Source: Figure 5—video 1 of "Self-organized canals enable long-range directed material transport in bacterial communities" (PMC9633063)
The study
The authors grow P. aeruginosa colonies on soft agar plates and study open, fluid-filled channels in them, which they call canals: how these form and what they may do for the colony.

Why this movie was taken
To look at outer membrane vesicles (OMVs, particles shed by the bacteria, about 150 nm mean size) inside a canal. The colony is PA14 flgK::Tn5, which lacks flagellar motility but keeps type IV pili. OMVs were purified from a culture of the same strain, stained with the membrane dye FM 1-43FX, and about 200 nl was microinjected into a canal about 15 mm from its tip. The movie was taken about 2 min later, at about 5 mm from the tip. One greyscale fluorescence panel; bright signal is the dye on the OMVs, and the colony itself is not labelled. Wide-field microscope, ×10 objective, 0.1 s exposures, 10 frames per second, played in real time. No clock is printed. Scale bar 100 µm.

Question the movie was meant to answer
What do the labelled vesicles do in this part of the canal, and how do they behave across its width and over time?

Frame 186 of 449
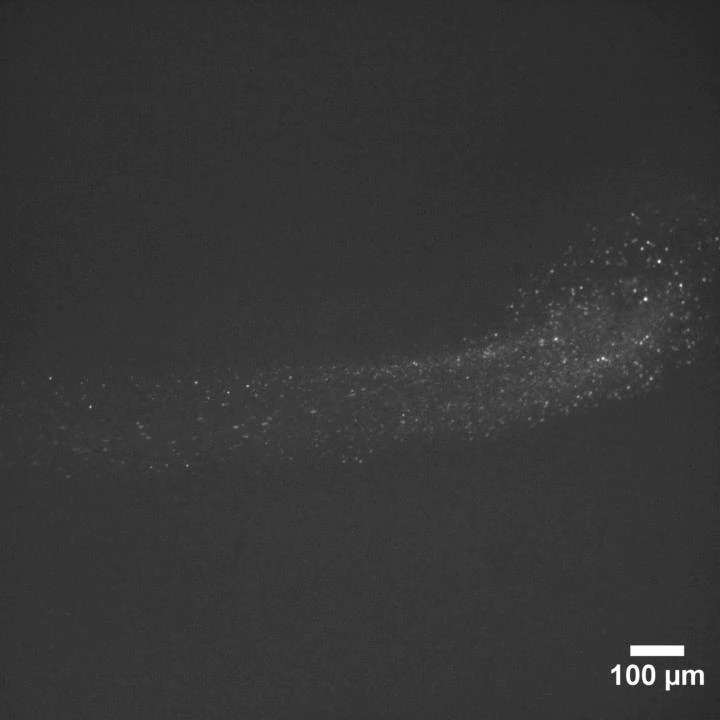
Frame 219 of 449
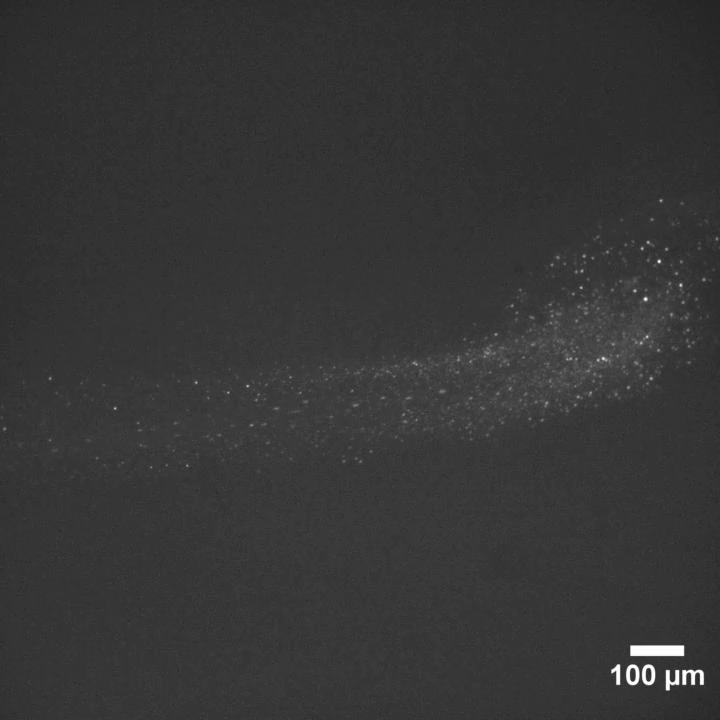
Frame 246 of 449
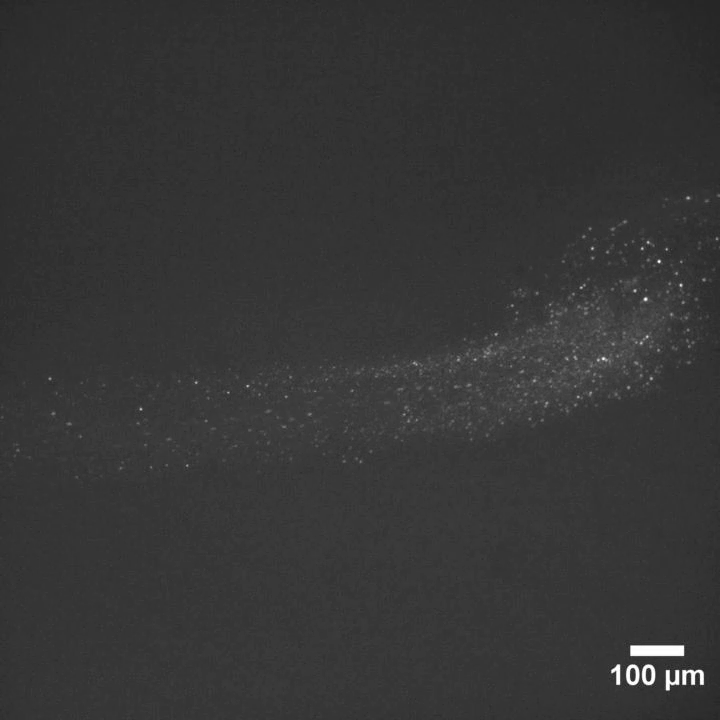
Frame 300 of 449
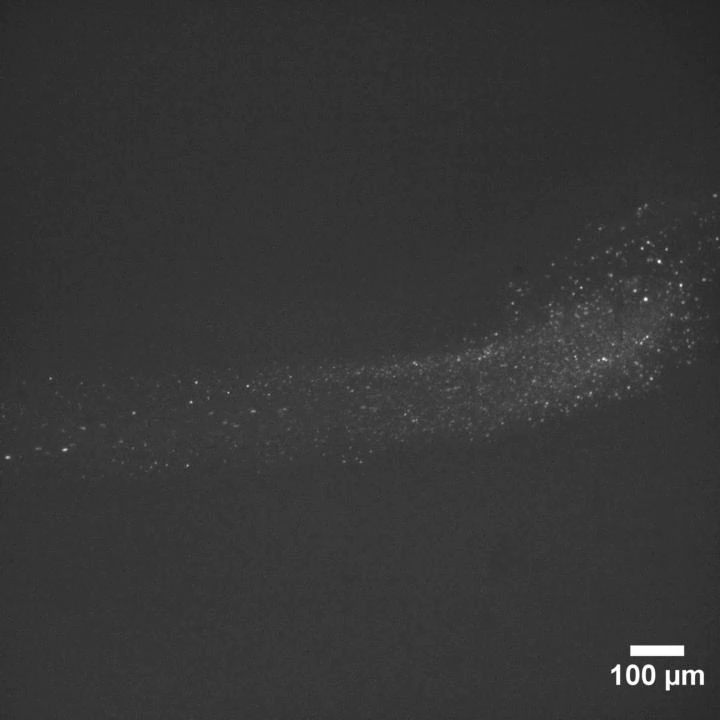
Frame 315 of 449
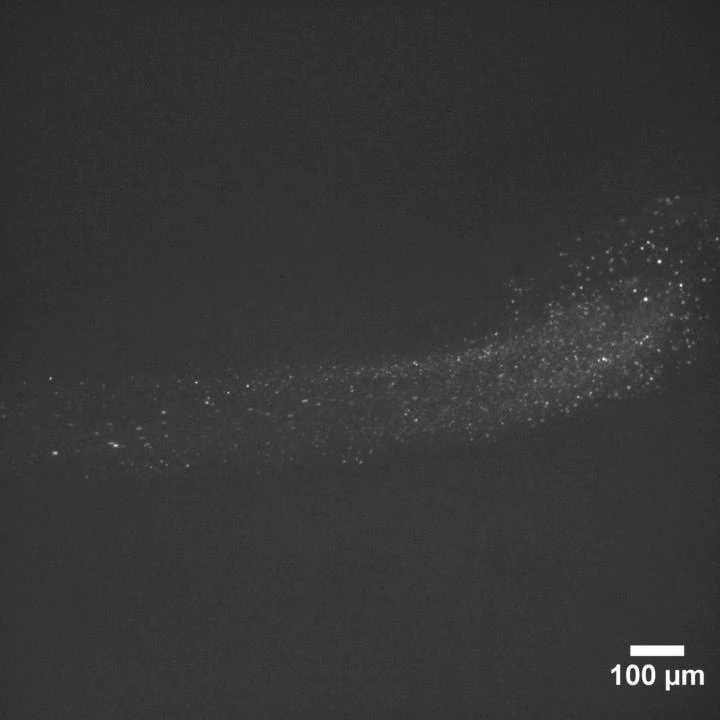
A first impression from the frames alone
Canal surfaces reversibly capture vesicles while flow continues beside them. Seen: several moving OMVs stop and remain (about 6.5, 7.2, 9.6 and 13.1 s), and one fixed since the start leaves at about 8.7 s, with other vesicles passing nearby. Most fixed OMVs move less than free diffusion would allow. Inference: the canal is both conduit and deposition surface, so cells or matrix at its boundary may collect OMV cargo from the stream. Attachment partner is unknown; matrix, cells, pili, agar roughness or dye-stained bacteria are all possible.

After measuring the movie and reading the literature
A few vesicles stop beside the canal stream
In one 15-second movie of a bacterial colony's fluid canal, hundreds of labelled vesicle-like spots stay pinned along its edges and bend, and two can be cleanly followed from the stream into a dead stop and one cleanly seen to let go, although what holds them is unknown.

What cannot be tested comes first: the files hold one labelled canal, no beads, no mutants, no cell or matrix label and no depth. So the holding partner is unknown.

What is seen is real. Vesicle-like spots fall into two states. One flows, fastest near mid-canal (about 100-155 um/s). The other, 362-404 spots at a time, stays put along both margins and above all in the bend. Fixed spots are far stiller than free ones: median squared displacement is 0.93 um2 after 10 s, against 9.8 expected for 150 nm spheres even in the viscous fluid the authors assume. For 12% of the fixed tracks, slow free motion in such a fluid is not excluded.

The states exchange, but clean cases are few. A strict search found five stops and five releases. Inspection leaves two clean stops and one clean release; one release is a tracking error and the rest are ambiguous. One vesicle was followed for 240 um, stopped at 7.4 s within an exposure, and its site stayed lit to the end. Another stopped at 9.8 s and remained. One spot, still since the start, left at 8.7 s and gained speed over about 1.5 s, with a bright body still 37 um behind. A simulation without stops gave no false events; with them, the search recovered 6 of 24 stops and 1 of 25 releases. The counts are therefore minima and no rate is claimed. The reader's 6.5 s stop is slow settling, and the one near 13.1 s lacks a tracked approach.

The word 'reversibly' is too strong: one clean release, no vesicle cleanly seen both caught and freed, and 302 of 330 bright sites persisting.

The plainest explanation is deposition or lodging where flow is slow. The authors' model puts the fast layer at the air surface and slow fluid at the bed, and gradual acceleration after release fits a rise through that gradient, an inference. The paper leaves bed composition open: one section measures no colony thickness in a canal, while a schematic draws cells there. Creeping margin spots may ride on cells or simply roll.

The paper reports transport and accumulation near the tip; Figure 5C contains unmarked still dots, and the passages read do not mention stops along the way. Vesicles binding to bacteria, hindered particles in biofilm, and beads arrested at agar are already in print. What remains new is a small one: arrest, and one clean release, of vesicle-like spots beside a canal stream.

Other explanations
1. Specific capture by cells, matrix or pili, about 20%. For: most fixed spots are at margins and bend; some creep or hop, e.g. (379,44) to (378,50), and 54 of 230 long tracks drift >3 um. Fig 4B draws cells beneath the canal liquid. Against or missing: App. 1 fig 2 measures about zero colony thickness in a canal; no label, mutant or bead control. The two figures leave bed composition open.
2. Stagnant fluid without attachment, about 7% as the main cause. It explains several slow arrivals (tracks 7140, 7106). Against: 10 s MSD is 0.93 um2 versus 9.8 expected even at 12 mPa s; 88% of fixed tracks are below half of that, so 12% are not excluded.
3. Fixed spots are stained or autofluorescent cells, about 3% as the main cause; it may account for some long-lived spots. It cannot explain the two clean arrivals.
4. Tracking or compression artefact. Explains release 1445 and probably many loose events (26 arrivals, 18 departures). Excluded for the 2 clean stops and 1 clean release by eye.
5. Direct collision released the spot at 8.7 s. Against: it had moved by 8.8 s with the following bright body about 20 px (37 um) upstream. A disturbance at a distance is not excluded.

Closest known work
PMC9633063 (opened): same movie; transport and tip accumulation. Left as new: stops and one clean release along the route, and the size of the fixed population.
PMC9769862 (opened, passages; nearest outside paper): membrane vesicles binding to living bacterial surfaces, followed by fluorescence at 20 s intervals and fast AFM. Same: vesicle attachment. Differs: Paracoccus, cells fixed on a coverslip, no canal; here the partner is unidentified.
PMC7864955 (opened, passages): 40-500 nm particles in P. aeruginosa biofilm. Same: hindered motion. Differs: synthetic beads, diffusion rather than capture from a stream.
PMC4613199 (opened, passages): submicron beads in a B. subtilis swarm sometimes stood still, stuck to one another or to agar. Same: tracers arrested at agar. Differs: not vesicles or canals.
PMC4718715 (search listing only, not opened): spontaneous Brownian detachment of colloids; a physical analogue of release.

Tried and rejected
949-site step search, 139 candidates, many transient passages. Loose tracking, 26 arrivals and 18 departures, too permissive. Strict set 5 and 5, cut to 2 clean and 1 clean by eye. Rates, dwell times and net accumulation are dropped: detector recall is 6/24 and 1/25, site turnover includes hops, and 29 gained against 19 lost sites is inconclusive. Cross-flow D rises from 2.45 to 8.5 um2/s with lag, which free diffusion in straight flow would not give; path curvature is the likely reason, so only the shortest lag is used. Phase-contrast movies gave 25,399 texture steps and no usable single-cell test.

